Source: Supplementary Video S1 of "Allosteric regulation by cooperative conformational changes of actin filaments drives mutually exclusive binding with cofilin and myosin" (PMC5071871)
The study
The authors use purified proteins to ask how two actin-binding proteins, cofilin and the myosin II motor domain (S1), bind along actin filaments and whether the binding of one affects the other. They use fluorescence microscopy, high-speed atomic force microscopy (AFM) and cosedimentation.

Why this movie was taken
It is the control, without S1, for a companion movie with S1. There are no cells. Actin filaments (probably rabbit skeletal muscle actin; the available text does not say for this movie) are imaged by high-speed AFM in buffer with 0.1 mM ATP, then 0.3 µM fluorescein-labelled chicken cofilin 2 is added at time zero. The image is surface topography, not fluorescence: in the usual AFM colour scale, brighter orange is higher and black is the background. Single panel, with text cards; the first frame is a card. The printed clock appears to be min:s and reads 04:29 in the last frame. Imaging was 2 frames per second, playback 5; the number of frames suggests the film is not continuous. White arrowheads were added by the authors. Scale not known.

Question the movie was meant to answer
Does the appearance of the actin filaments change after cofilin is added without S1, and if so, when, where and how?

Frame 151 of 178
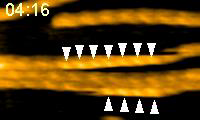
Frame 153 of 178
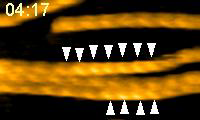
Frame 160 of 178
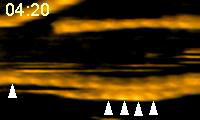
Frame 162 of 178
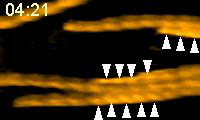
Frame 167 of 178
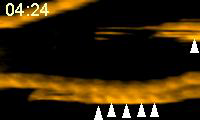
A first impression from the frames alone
A second filament may break at a small cofilin cluster, where the lone arrowhead was placed one second earlier. Seen: at 04:19 the lower band's outer filament runs past the field edge. At 04:20 a lone arrowhead marks the band several crossovers from the four-crossover cluster, and the filament beside it looks thin. At 04:21 the outer filament has a blunt free end within a small fraction of a crossover of that mark, and the part beyond it is absent. Established: severing is favoured at or near edges of decorated stretches. Inference: a one-crossover cluster, too short to give a spacing, may be where the filament broke. The notes treated the mark and the end separately. If right, two breaks at clusters fall within about a second, and a very small cluster suffices. The far part could instead have slid away while the near part was already a separate filament.

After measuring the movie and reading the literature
Lone cofilin mark belongs to the unbroken neighbour
One actin filament most likely did break within about a second, but the cofilin patch marked beside the new end sits on the neighbouring filament, which stayed whole, so this movie does not show a filament breaking at a tiny marked cofilin patch.

What cannot be tested comes first: there is one break in one movie, the far side of the cut is off the field, and raw heights are not available. The cause of the break is therefore open.

The first reader proposed that a second actin filament broke at a very small cofilin cluster, because a lone arrowhead appeared at 04:20 and a free end was seen almost at the same place a second later. Mark and end are both there, but on different filaments.

Before 04:20 the lower band on the left is three filaments packed side by side, and the outermost reaches the field edge with no visible gap. At 04:20 the bundle opens and this filament becomes a thin streak. At 04:21 it has a blunt end at x about 14 px and the rest is gone. Its crossovers shift by 0-9 px, at most 15 nm, so an end sliding in from well outside is unlikely. A new cut is the likeliest reading, about 85%.

The arrowhead touches the inner filament. In frame 161 a black gap separates its tip from the outer filament. The inner filament has a tall crossover at that position, taller than the next two in 16 of 17 later frames, and it never breaks. This meets the first reader's own refutation test. Against full certainty: before the break the inner crossover was resolved in only 3 of 14 frames, and its spacing is that of bare actin, so calling it cofilin rests on height and the authors' arrow.

An unmarked patch on the outer filament could still be the break site. Its ridge was raised near the future end, and the pre-cofilin control matches only part of this. But left-edge rises also occur in Video S2, the filaments are packed there, and the field cuts the patch off. A cut by the scanning tip is also possible.

The paper does not report the event; its one figure of this experiment shows other times. An earlier HS-AFM study by overlapping authors already scored severing at short clusters, about 80% within half a helix of a boundary, and simulations suggest that two cofilins may suffice. A correct version would not have been new.

One side result: beside the large cluster on the cut filament, the bare half helix shortened from 33.3 to 23.6 nm as the end became free. An earlier growth step of the same cluster needed no visible cut, so 1 of 2 steps coincided, and ordinary stepwise growth explains both.

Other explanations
(a) Break at an UNMARKED tall patch on the outer filament at the field edge. For: ridge 408-418 at x=0-10 before the break, falling by x=10-15; after the 6-9 px shift the new end maps to x about 5-8, near the edge of that rise; the pre-cofilin control does not rise at 5-10. Against: three filaments are packed there, left-edge rises also occur in the control (x=0-5) and in Video S2, and the field edge cuts the patch so it has no size or spacing. About 20%, not testable here.
(b) First reader's version, the marked one-crossover cluster was the break site. Against: the mark is on another, intact filament. Below 5%.
(c) Hidden pre-existing end, the near part already separate. For: an abutted end could hide in a packed bundle, and a 10-15 nm shift did occur. Against: no gap seen in frames 146-159. About 12%.
(d) Cut or sweep by the AFM tip, alone or as a contribution. For: streaked lines in 160, and a neighbour swept across at the same time. Against: none seen in the 25-frame pre-cofilin segment, which is short. About 25%. (a) and (d) concern the cause and can overlap with the best explanation.

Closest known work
Nearest: PMC4337605 (opened), Ngo et al. 2015 eLife, overlapping authors, HS-AFM of actin with cofilin. Same: severing near or within short clusters; about 60% inside clusters (mostly end half helices), about 40% in the neighbouring bare half helix, about 80% within half a helix of a boundary. It also shows cluster growth towards the pointed end with pitch shortening before a peak rises. Differs: many scored events. Nothing is left as new from the first reader's claim.
PMC11296705 (opened), eLife 2024: short bare half helix on the pointed-end side; strong attachment to the membrane suppresses cluster growth; severing at or near boundaries. Differs: the passages read do not time pitch change to a cut.
PMC7961102 (opened): simulations in which two contiguous cofilins suffice, so the small-cluster idea exists already.
PMC10949937 (search opening only, not opened): boundary severing unaffected in fascin bundles.

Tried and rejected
Assigning the lone mark to the outer filament: rejected by the dark gap and the persistent inner crossover. Sliding-in of an old end: disfavoured by crossover tracking. Left-edge height as proof of a cluster: not accepted, since left-edge rises occur elsewhere. The first S2 edge test failed with an error and was redone with a fixed window. Automated end finding failed after frame 167 because it fell onto the inner filament; ends were read from row thresholds and maps. Recession of the new end (x about 14 to 28, frames 162-167) is visible, but tip erosion or flutter cannot be separated from depolymerisation.

